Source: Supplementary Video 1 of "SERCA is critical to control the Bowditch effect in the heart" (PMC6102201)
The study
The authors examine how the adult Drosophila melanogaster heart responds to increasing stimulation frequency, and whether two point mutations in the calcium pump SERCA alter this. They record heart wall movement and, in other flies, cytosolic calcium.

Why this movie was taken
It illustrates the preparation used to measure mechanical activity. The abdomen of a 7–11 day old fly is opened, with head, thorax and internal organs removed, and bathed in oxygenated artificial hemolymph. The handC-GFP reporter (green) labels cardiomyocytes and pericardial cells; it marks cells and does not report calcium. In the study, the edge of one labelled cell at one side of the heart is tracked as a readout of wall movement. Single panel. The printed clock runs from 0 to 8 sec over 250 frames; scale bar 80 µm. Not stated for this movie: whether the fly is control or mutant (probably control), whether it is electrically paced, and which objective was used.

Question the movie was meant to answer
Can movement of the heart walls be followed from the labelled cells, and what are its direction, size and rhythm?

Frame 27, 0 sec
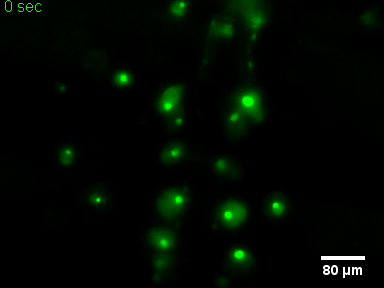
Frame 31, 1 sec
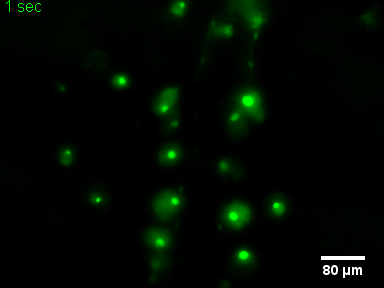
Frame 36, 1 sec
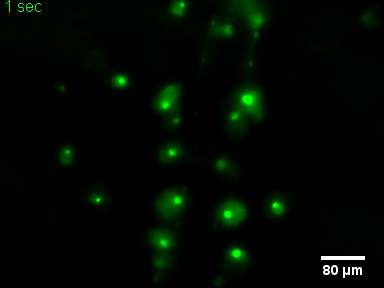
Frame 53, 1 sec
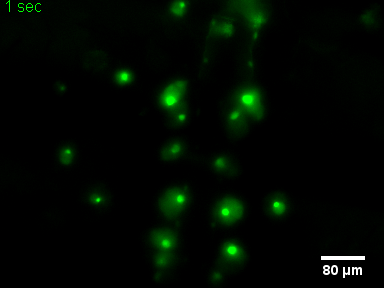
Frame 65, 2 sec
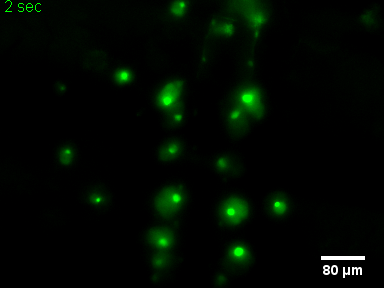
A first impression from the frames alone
Coupled beats: modest squeeze, extra opening, prompt large squeeze, usually a pause. Seen: five groups (about frames 23-38, 113-133, 148-165, 190-207, 232-250) have a squeeze from rest followed within about 0.4 sec by a larger one, and, where the record continues, a rest. The short coupling interval looks less variable than the rests. Inference: pacemaker doublets, re-excitation or calcium-triggered early beats. The last would bear on a SERCA study, because spontaneous store release can trigger beats. Pacing and genotype are not stated, so paired stimuli or a mutant heart are possible.

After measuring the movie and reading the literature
Fly heart is pulled open between paired squeezes
In one opened fly abdomen the heart squeezes irregularly, often in close pairs, and in 5 of 5 such pairs a slower tissue pull opens it beyond its resting width, which can by itself make the first squeeze look smaller than the second.

What cannot be tested comes first. The reporter shows neither calcium nor voltage, genotype and pacing are not stated, no stimulus log exists, and there is one movie of one fly. So the cause of the pairing, and any link to SERCA, stay open.

The reader saw something real. Twelve squeezes occur at irregular intervals of 0.42-1.04 s. Five of five listed pairs are present, 0.42-0.51 s apart, and in five of five the heart opens past its resting width between the two. A pause follows three of four pairs; the first group is a triplet. Measured from rest, the second squeeze is larger in four of five pairs and reversed in the pair at frames 148-165.

The addition is a second movement. Six times, 1.39 s apart on average with 8% variation, upper heart-side cells slide lengthwise by about 8-10 pixels (16-18 µm); squeeze intervals vary by 38%. In six of six, two cells well outside the heart also move, by about one pixel, and they hardly move during the isolated squeeze at frame 54. Yet another lateral cell stays still, so this is not a uniform shift of the whole body wall. One pull begins without a squeeze, opening the heart slowly. Ordinary relaxation does not overshoot in five of five comparison squeezes.

Does the pull explain the 'modest' first squeeze? I took the relation between pull and width from that one squeeze-free pull and subtracted it elsewhere. At one cell pair the first and second squeezes became equal (11.5 and 11.3 pixels) and the spread of first squeezes fell from 23% to 7%. Against this, the subtraction overcorrects at another level and predicts larger openings than seen in 15 of 15 comparisons, so simple addition is only approximate. Cancellation is supported, not proven.

Which tissue pulls is inferred at best: alary, ventral longitudinal or body wall muscle, or an unseen heart segment. Reviews propose that alary muscles help the heart open. Stretch triggering the second squeeze is possible, but opening size does not significantly relate to coupling, alternation is matched by 39% of surrogates, and only the tight latency (1.4%) hints at coupling.

The paper counts ectopic beats and arrhythmicity but shows neither this pattern nor the second movement. Closely coupled fly heart contractions are known from channel mutants. What remains is a caution from one preparation: tracking one cell edge can mix two movements and change apparent beat size.

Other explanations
1. Pacemaker doublets, re-excitation or calcium-triggered early beats alone (first reader). For: 5 of 5 pairs are two discrete squeezes; ectopic beats and burst action potentials are known in fly hearts. Against as a full account: does not give the opening, the movement of outside cells, or pull 62-77. Missing test: voltage or calcium. As cause of the second squeeze only: 0.35.
2. Stretch from the pull evokes the second squeeze. For: 6 of 6 pulls end in a squeeze 5-9 frames after the peak; shuffled-interval surrogates match alternation plus that tightness in 1.4%. Against: alternation alone is matched in 39%; opening does not relate significantly to coupling (r 0.58-0.64, p 0.24-0.30); squeeze 54 came 0.51 s after the last with no pull; a squeeze ends any opening, so the latency is partly built in. Piezo work shows load sensing, not stretch-evoked beats. 0.2.
3. Paired or field stimuli driving heart and skeletal muscle. For: 16 ms field pulses are used in the study. Against: Methods and S6 show stepped pacing with no paired pulses; squeeze CV 0.38. No log. 0.1.
4. A neighbouring heart segment fills or drags this one. For: ctrlL2 stays still; opening grows along the tube. Against: 6 of 6 pulls reach cells outside the heart. 0.2.
5. Beats from opposite ends. Width minima at level 3 precede level 2 in 12 of 12 squeezes; level 4 precedes level 3 in 5 of 5 first squeezes but 0 of 5 second ones. So upper-field direction is the same; the lower end is not settled. 0.08.
6. Drift, focus or splice. Distinct frames and a still cell. L2 brightens with pulls, so depth movement contributes to projected widths. As full explanation 0.03.

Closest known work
Nearest for paired contractions: PMC5459509 (opened, passages): sei and KCNQ mutant hearts, two-peaked or bursting action potentials matching wall movement 1:1. Same: closely coupled contractions. Differs: voltage recorded in channel mutants; no opening past rest in the passages read.
PMC4087024 (opened, passages): same lab; ectopic beats and asystoles in calcium, more with age. Differs: no wall opening or pull.
Nearest for opening: PMC10822924 (opened, passages): alary muscles proposed to control heart opening or inflow, with no consistent link to heart rate, or to be only elastic. Differs: review, no such recording.
PMC10744189 (opened, passages): alary muscles needed for lumen opening in pupae; ventral longitudinal muscles thought to be modified skeletal muscle.
PMC9515499 (opened, passages): Piezo and load in the fly heart.
PMC12965717 (opened, passages): cites alternating beat direction and nerves to conical chamber and alary muscles.
PMC2944847 (not opened, search abstract): mosquito ventral abdominal contractions.
Left as new: in one preparation, the measured overlap of a slow pull with paired squeezes and its effect on apparent squeeze size. Search covered titles and abstracts of open papers only.

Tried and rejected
Repeated or spliced frames and drift: none. Opening as recoil: rejected, 5 of 5 comparison squeezes do not overshoot by more than 0.4 px; the squeeze at 82 did end 1.5 px above the L3/R3 rest, during a slow baseline shift. Strict alternation as proof of 2:1 locking: surrogate 39%, not evidence. Opening size against coupling: not significant. My first statement that all lateral cells are still was wrong: two of three share a small pull in 6 of 6 events. My first statement that all squeezes run bottom to top was too wide: 12 of 12 between levels 3 and 2, but level 4 does not lead in second squeezes. Linear subtraction overcorrects at L2/R2 and overpredicts openings 15 of 15. Optical flow used only as a picture. Literature searches for doublets returned mostly human work; Dulcis and Levine was not found.

